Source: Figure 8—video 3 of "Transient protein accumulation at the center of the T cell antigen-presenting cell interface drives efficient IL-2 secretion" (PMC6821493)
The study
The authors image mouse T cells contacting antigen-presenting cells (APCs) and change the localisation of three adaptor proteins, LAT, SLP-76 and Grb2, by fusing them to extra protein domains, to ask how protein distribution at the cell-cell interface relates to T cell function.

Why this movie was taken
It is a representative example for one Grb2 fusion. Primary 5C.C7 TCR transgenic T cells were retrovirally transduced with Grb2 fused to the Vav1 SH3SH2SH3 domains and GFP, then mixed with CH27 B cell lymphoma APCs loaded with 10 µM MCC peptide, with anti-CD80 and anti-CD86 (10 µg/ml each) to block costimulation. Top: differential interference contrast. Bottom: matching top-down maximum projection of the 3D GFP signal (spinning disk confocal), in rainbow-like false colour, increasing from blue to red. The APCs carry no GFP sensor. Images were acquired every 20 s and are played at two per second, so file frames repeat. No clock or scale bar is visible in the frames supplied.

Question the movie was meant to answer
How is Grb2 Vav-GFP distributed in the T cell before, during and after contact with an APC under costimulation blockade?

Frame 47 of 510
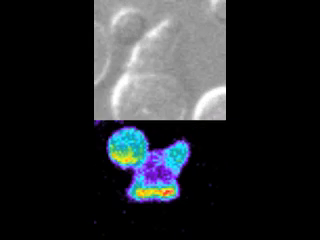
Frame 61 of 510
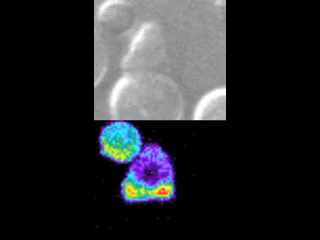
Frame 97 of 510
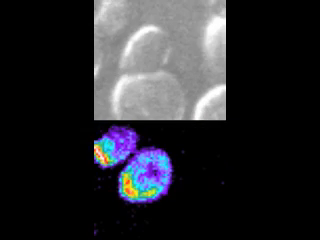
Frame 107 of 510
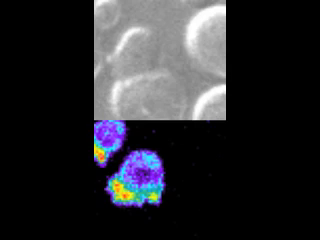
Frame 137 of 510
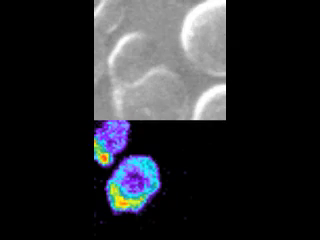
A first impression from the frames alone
Grb2 Vav-GFP accumulates at the contact, is lost for minutes while the couple stays attached, then returns as a weaker band. Frames: a strong band or corner accumulation at the contact (47 to 145) gives way to nearly even cytoplasmic signal (about 217 to 389, with brief foci). A shoulder patch follows (421 to 447), then a continuous band (451 to 505), without detachment. Established: early TCR-driven accumulation often declines after the first minutes. Inference: the late band could be a second episode of signalling-complex assembly, possibly triggered by mechanical re-spreading or fresh peptide-MHC. It implies that adhesion, early recruitment and late recruitment can be uncoupled under costimulation blockade.

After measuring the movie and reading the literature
Adaptor signal fades, then faintly returns at contact
In one T cell out of one that could be followed, a fluorescent signalling adaptor gathers strongly at the contact with a partner cell for about two minutes, evens out for several minutes, and then forms a weaker band facing the partner while the T cell changes shape and the two appear to stay attached.

What cannot be tested comes first: this is one couple, with no inert fluorophore, 3D stack or signalling readout, and no second movie of this construct under blockade. The cause of the late band is therefore inferred.

The T cell couples with the GFP-free cell below it and, by eye in DIC, stays attached. The file is 34 images each held 15 frames, about 11 minutes; the figure's 0:00 matches file frame 61.

The sequence is real in this 1 couple. On an ordinal colour scale the contact side relative to the rest of the cortex averages 1.51 in images 4-10, 1.00 (maximum 1.12) in images 15-26, and 1.18-1.41 in all 4 of the last images, 31-34. A search without an assumed contact finds 1.10-1.37 with scattered direction in images 13-26 and 1.51-1.66 at 20-50 degrees, the APC face, in the last four. Bleaching does not explain it.

Several measurements limit it. Peak brightness in the late band (0.73-0.78) is no higher than quiet foci (up to 0.77), so the signal is rearranged rather than brighter. Bright-pixel area and enrichment overlap quiet values. The patch in images 27-30 is not separable from quiet variation. T cells before coupling are already uneven by 1.13-1.85. The late band is on the right of the contact, whereas the early patch faded at the left corner.

The band arrives with a new lobe, a changed DIC outline and a displaced GFP-dim region, presumably the nucleus, though that measure overlaps the quiet range in image 31 and is not independent of the band. I favour re-polarisation and re-spreading on the APC (about 60%), over tilt in the projection (20%) and a specific second signalling episode (15%).

None of 5 other movies repeats the sequence; LAT Vav shows a partial dip and recovery and Grb2 V3 at most a marginal one. All five end before the comparable image.

The paper plots the first half: about 93% of couples at coupling, about 20% at 420 s, with this couple shown after loss at 3:00. It does not report the return, firm only at 520-580 s, after the last scored time. LAT phosphorylation under blockade is low at 7 and 10 minutes, no support for renewed signalling. Late polarity change during contact is known from actin work (PMC7049817). That attachment outlasts recruitment fits the published decline. What remains new is one modest, unreplicated event, worth scoring in the raw 46-frame sequences.

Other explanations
1. Specific second recruitment/signalling episode (first reader), about 15%. For: narrow one-sided band along the APC face. Against: peak brightness no higher than quiet foci; asymmetry within the pre-contact range; no signalling readout; the paper's population LAT phosphorylation under blockade is about 0.35-0.45 at 7-10 min with no clear rebound (Fig 2D; read by eye from bars, non-transduced-type population, so an asynchronous rebound would be hidden).
2. Geometry only: the cell rolls or the contact tilts in z so that an existing patch becomes edge-on in the projection, about 20%. For: maximum projection, DIC edge of the APC blurs at t28-34, the early and late sites differ. Against: by eye the contact is in profile at t20-26, yet no band.
3. Second-APC effect, about 5%: the large cell at right approaches from about t22 and the shoulder patches point to the notch between both cells; but the t31-34 band runs along the lower APC face.
4. Display, bleaching, noise or splice artefact, below 2% for the early-to-quiet loss and for the one-sided arrangement at t31-34. Noise is a live explanation for the t27-30 patch taken alone.

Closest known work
Nearest: PMC6821493 (source, opened): same couple, early peak and loss plotted; nothing after 420 s. What is left as new is only the one late band in one couple. Nearest outside paper opened: PMC7049817 (passages): synapses fluctuate and T cells go from symmetric synapse to polarised shape between 5 and 20 min while on the antigen-presenting surface; same kind of late polarity change during contact, but actin on planar surfaces, not Grb2 and not loss-then-return. PMC8583858 (opened, passages): 'biphasic' Orai1 accumulation, fraction of cells peaks at 15 min then falls in Jurkat cells on beads; not a return. Not opened, abstracts only: PMC7084896 (calcium and membrane potential oscillations in T cells coupled to APCs), PMC5964120 (two phases of LAT recruitment), PMC4378308 (GRB2 needed for LAT clusters). Seven searches gave no Grb2 loss-and-return in a maintained couple; older non-open Wülfing-group papers were not readable here.

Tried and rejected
First script failed. The fixed-APC-centre sector missed the early left-corner patch (contact/back 1.02 at t9), and its bright-pixel enrichment did not separate late from quiet images; I then used a contact-free polarity search and a wider sector set after seeing the overlays. Pre-contact masks in a check caught the neighbouring round cell, so both cells were re-measured by hand split. Tracking failed on SLP-76 Vav images 6-8 (area drop), which were judged by eye. True fold change and the authors' 40% threshold could not be recovered from false colour. Dating the return to t27 (440 s) was dropped: t27-30 are within or at the edge of quiet variation.

